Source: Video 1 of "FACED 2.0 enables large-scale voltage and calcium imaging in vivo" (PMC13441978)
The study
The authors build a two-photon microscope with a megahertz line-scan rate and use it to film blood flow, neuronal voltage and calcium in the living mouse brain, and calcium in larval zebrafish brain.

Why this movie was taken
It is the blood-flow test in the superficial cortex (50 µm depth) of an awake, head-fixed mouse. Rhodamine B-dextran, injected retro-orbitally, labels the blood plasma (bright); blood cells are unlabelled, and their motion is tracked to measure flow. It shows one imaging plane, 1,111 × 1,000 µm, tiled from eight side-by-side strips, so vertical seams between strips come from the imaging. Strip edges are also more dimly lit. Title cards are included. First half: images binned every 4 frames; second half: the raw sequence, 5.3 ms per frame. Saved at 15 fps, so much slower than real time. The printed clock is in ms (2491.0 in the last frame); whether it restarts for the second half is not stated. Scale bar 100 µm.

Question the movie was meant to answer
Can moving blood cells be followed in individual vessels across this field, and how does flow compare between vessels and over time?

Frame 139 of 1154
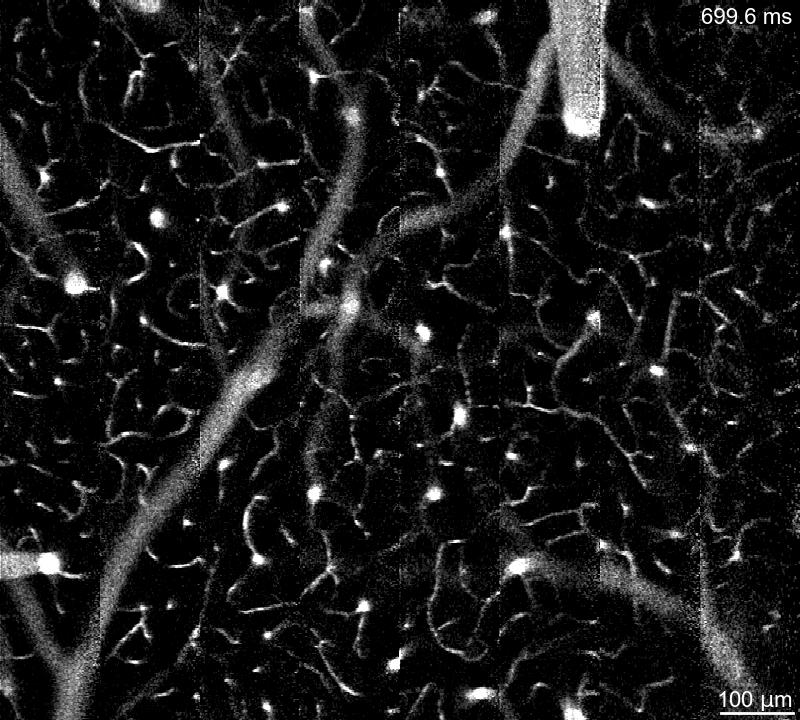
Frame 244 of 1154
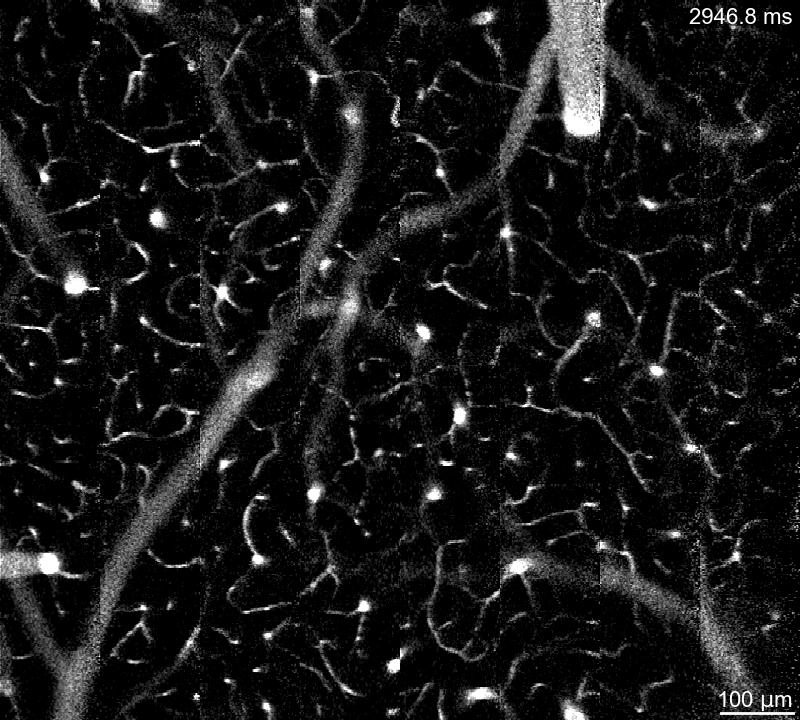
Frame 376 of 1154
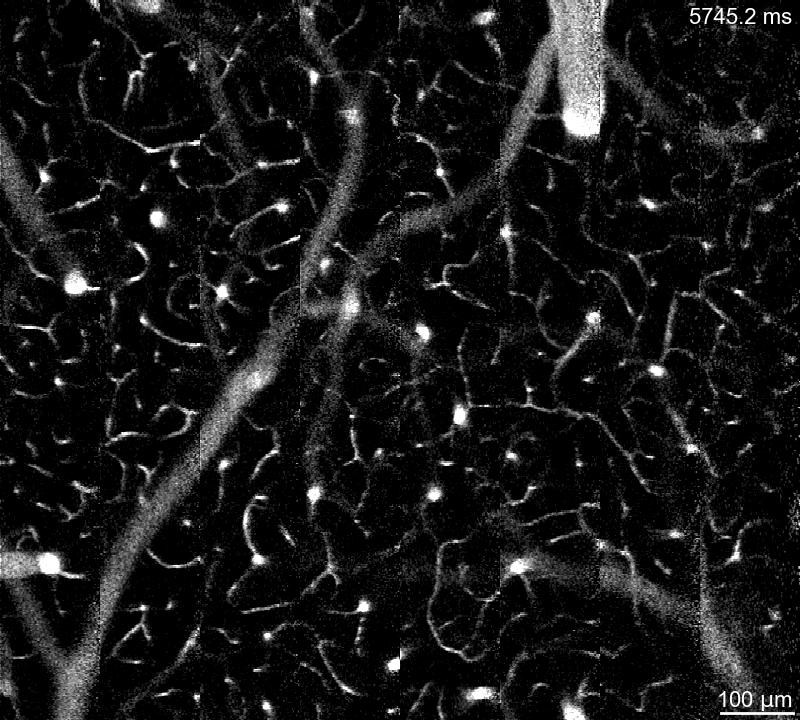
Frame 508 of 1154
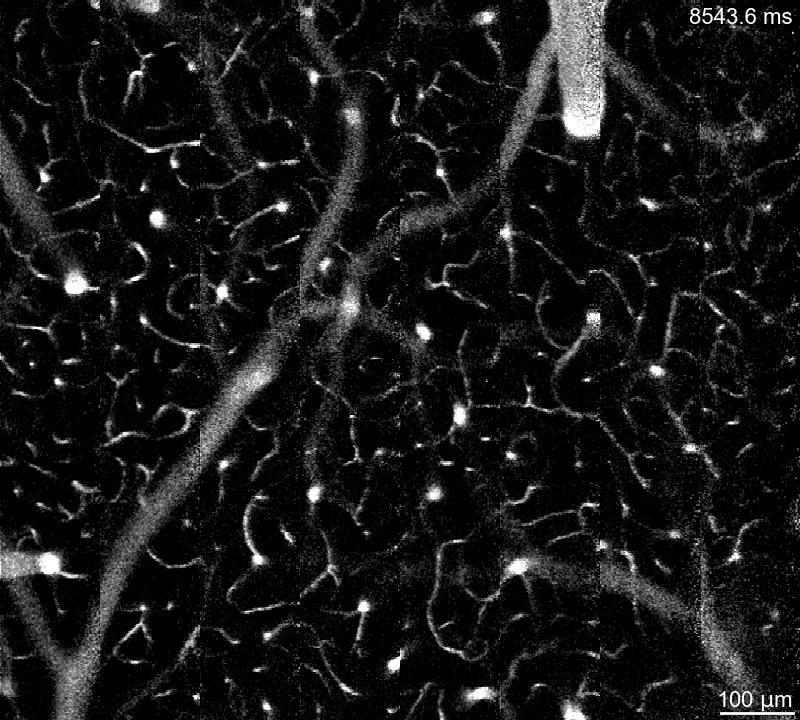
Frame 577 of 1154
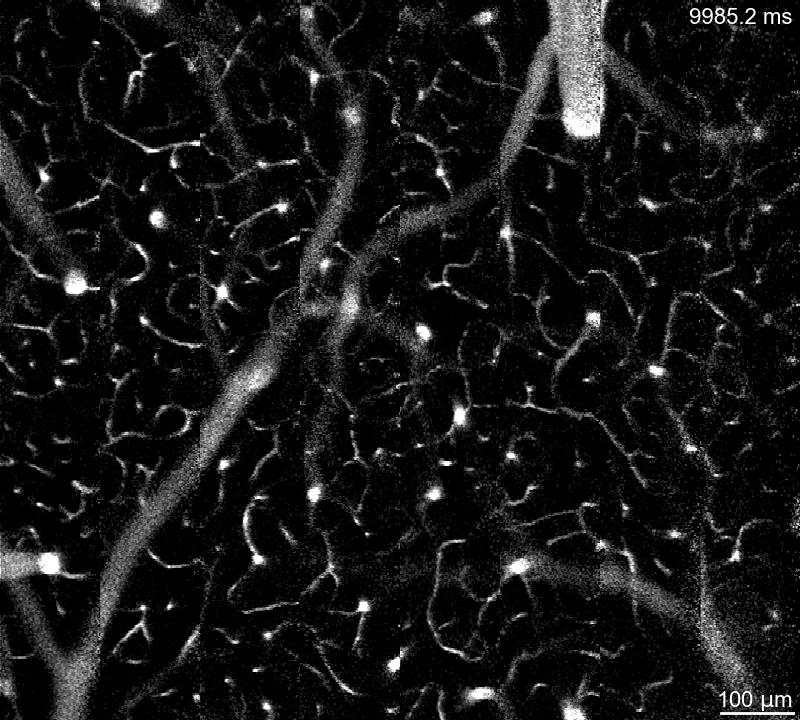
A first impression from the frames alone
Large dark bodies cross one capillary loop at least three times in 10 s, perhaps too often for random white-cell arrivals. The notes record a plasma-bright stretch with a dark body behind it at about 1.7–1.9 s, 3.0–3.2 s and 9.8 s. In mouse blood red cells outnumber white cells by a thousand or more to one, and a capillary usually carries tens of cells per second, so random arrivals should be tens of seconds apart. Three in 10 s suggests that white cells are preferentially routed here, that many bodies are red-cell trains, or that something upstream releases cells in bursts. The rate argument is inference and rests on three events in one chosen vessel.

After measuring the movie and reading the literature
Dark plugs repeatedly take one capillary branch
Three times in 10 seconds a dark plug, possibly a white cell with red cells queued behind it, crossed the same brain capillary behind a bright cell-free gap, and each time the neighbouring branch briefly darkened; the events are real, but three is not clearly more than chance would give when hundreds of capillaries are watched.

What cannot be tested comes first: white cells are not labelled, the blood count is unknown and only 10 of 31.8 s are shown, so cell identity and an excess over random arrival remain open.

Three dark plugs do cross this loop in the 10-second binned half, at about 1.8, 3.2 and 9.9 s, each behind bright plasma. Nothing else in the loop is comparable, and tissue shift is at most 0.2 pixel. The raw half repeats the first passage at the same clock time.

At raw rate only that first passage can be dissected. Its front moves at 0.31 mm/s, the red cells ahead leave at 0.61-0.89, and its rear closes at 0.49. That is expected of a slow white cell with red cells queued behind. Two passages in another capillary behave alike, but two in further capillaries do not, so the count is 3 of 5, and pure red-cell trains account for some bodies or perhaps all.

The loop is the faster arm of a dividing junction; the source paper's speed map agrees. The slower arm darkens at all three passages, and strong dips there occur in 10 of 236 frames, all within those passages. The coupling is seen; that queued red cells spill sideways is inference, from one junction.

Is three too many? The field-wide total is not: 33 detections in 407 segments, 9 with time reversed, against 10-120 expected for assumed cell ratios and flux. Clustering looks stronger: five segments have three, where equal sharing predicts under 0.1. But only the loop and one other are clean, fast vessels are nearly invisible to the detector, and if flux varies strongly the chance of two such segments rises to 0.05-0.25. Preferred routing is therefore possible, not established. Bursts cannot be judged from three events.

The source paper reports flow speeds; the passages, Fig. 1, Extended Data Fig. 6 and supplements searched show no single passages or leukocytes. The nearest opened result is human retina, where dark red-cell tails behind leukocytes keep to preferred paths and favour the faster branch. In mouse cortex, a subset of capillaries stalls repeatedly. What remains new is small: a cortical example with a sibling-branch pulse, 3 of 3 at one junction. Labelled leukocytes and the full recording would decide it.

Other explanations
1. Red-cell train or aggregate without a leukocyte (about 30%). For: the dark length exceeds one cell; in 2 of 5 raw-rate events the body moves at the gap's speed; darkening of both branches could be a train splitting. Against, for the loop: front at 0.31 mm/s with a gap front at 0.61-0.89 and tail at 0.49.
2. Random arrivals, uneven flux and picking one striking vessel (about 45% as the full account of the repeats). For: at 1,000:1 and 40-60 cells/s, 1.6-4.6 of 200 segments would have three or more by chance; strong flux variation removes most of the significance. Against: uniform models predict far fewer.
3. Burst release upstream (about 10%). For: two events 1.4 s apart, then 6.6 s. Against: n = 3 cannot show it.
4. Brief narrowing or stop (about 5%). Against: the dark front travels.
5. Motion, focus or tiling artefact (<1%). Against: shifts <=0.2 px, local to this vessel and its sibling, fewer hits in reversed time.

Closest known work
NEAREST, opened: PMC3935927, Arichika 2014, human retina. Same: dark red-cell tails behind leukocytes in kymographs, preferred pathways, preference for the faster daughter branch. It cites Nishiwaki 1996 (rat retinal leukocytes prefer the higher-flow branch) and Tam 2011 (leukocyte-preferred paths; plasma-gap capillaries as relief valves), neither opened. Left as new: mouse cortex, and a dip of the sibling branch time-locked to each plug (3 of 3, one junction).
PMC10495839 (opened by keyword), mouse cortex: a subset of capillaries stalls repeatedly rather than at random. Differs: stationary stalls.
PMC9191662 (opened by keyword), FACED 1.0: no match for leukocyte or stall.
PMC6516827, PMC10575526, PMC8962364, opened by keyword: no matching result in passages seen.
PMC6508667 not available.

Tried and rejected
Whole-segment averaging caught one of three loop events; short windows replaced it. The raw-half event as a fourth: rejected, same clock time. Straight-line speed from the darkest pixel: failed for events 2 and 3 at 42 ms sampling and gave about 0.15-0.19 mm/s for event 1, so no speed is claimed for events 2 and 3. Slow front as a general rule: rejected, 3 of 5 only. Overall rate too high: rejected. Strong significance of clustering: withdrawn after allowing flux to vary.

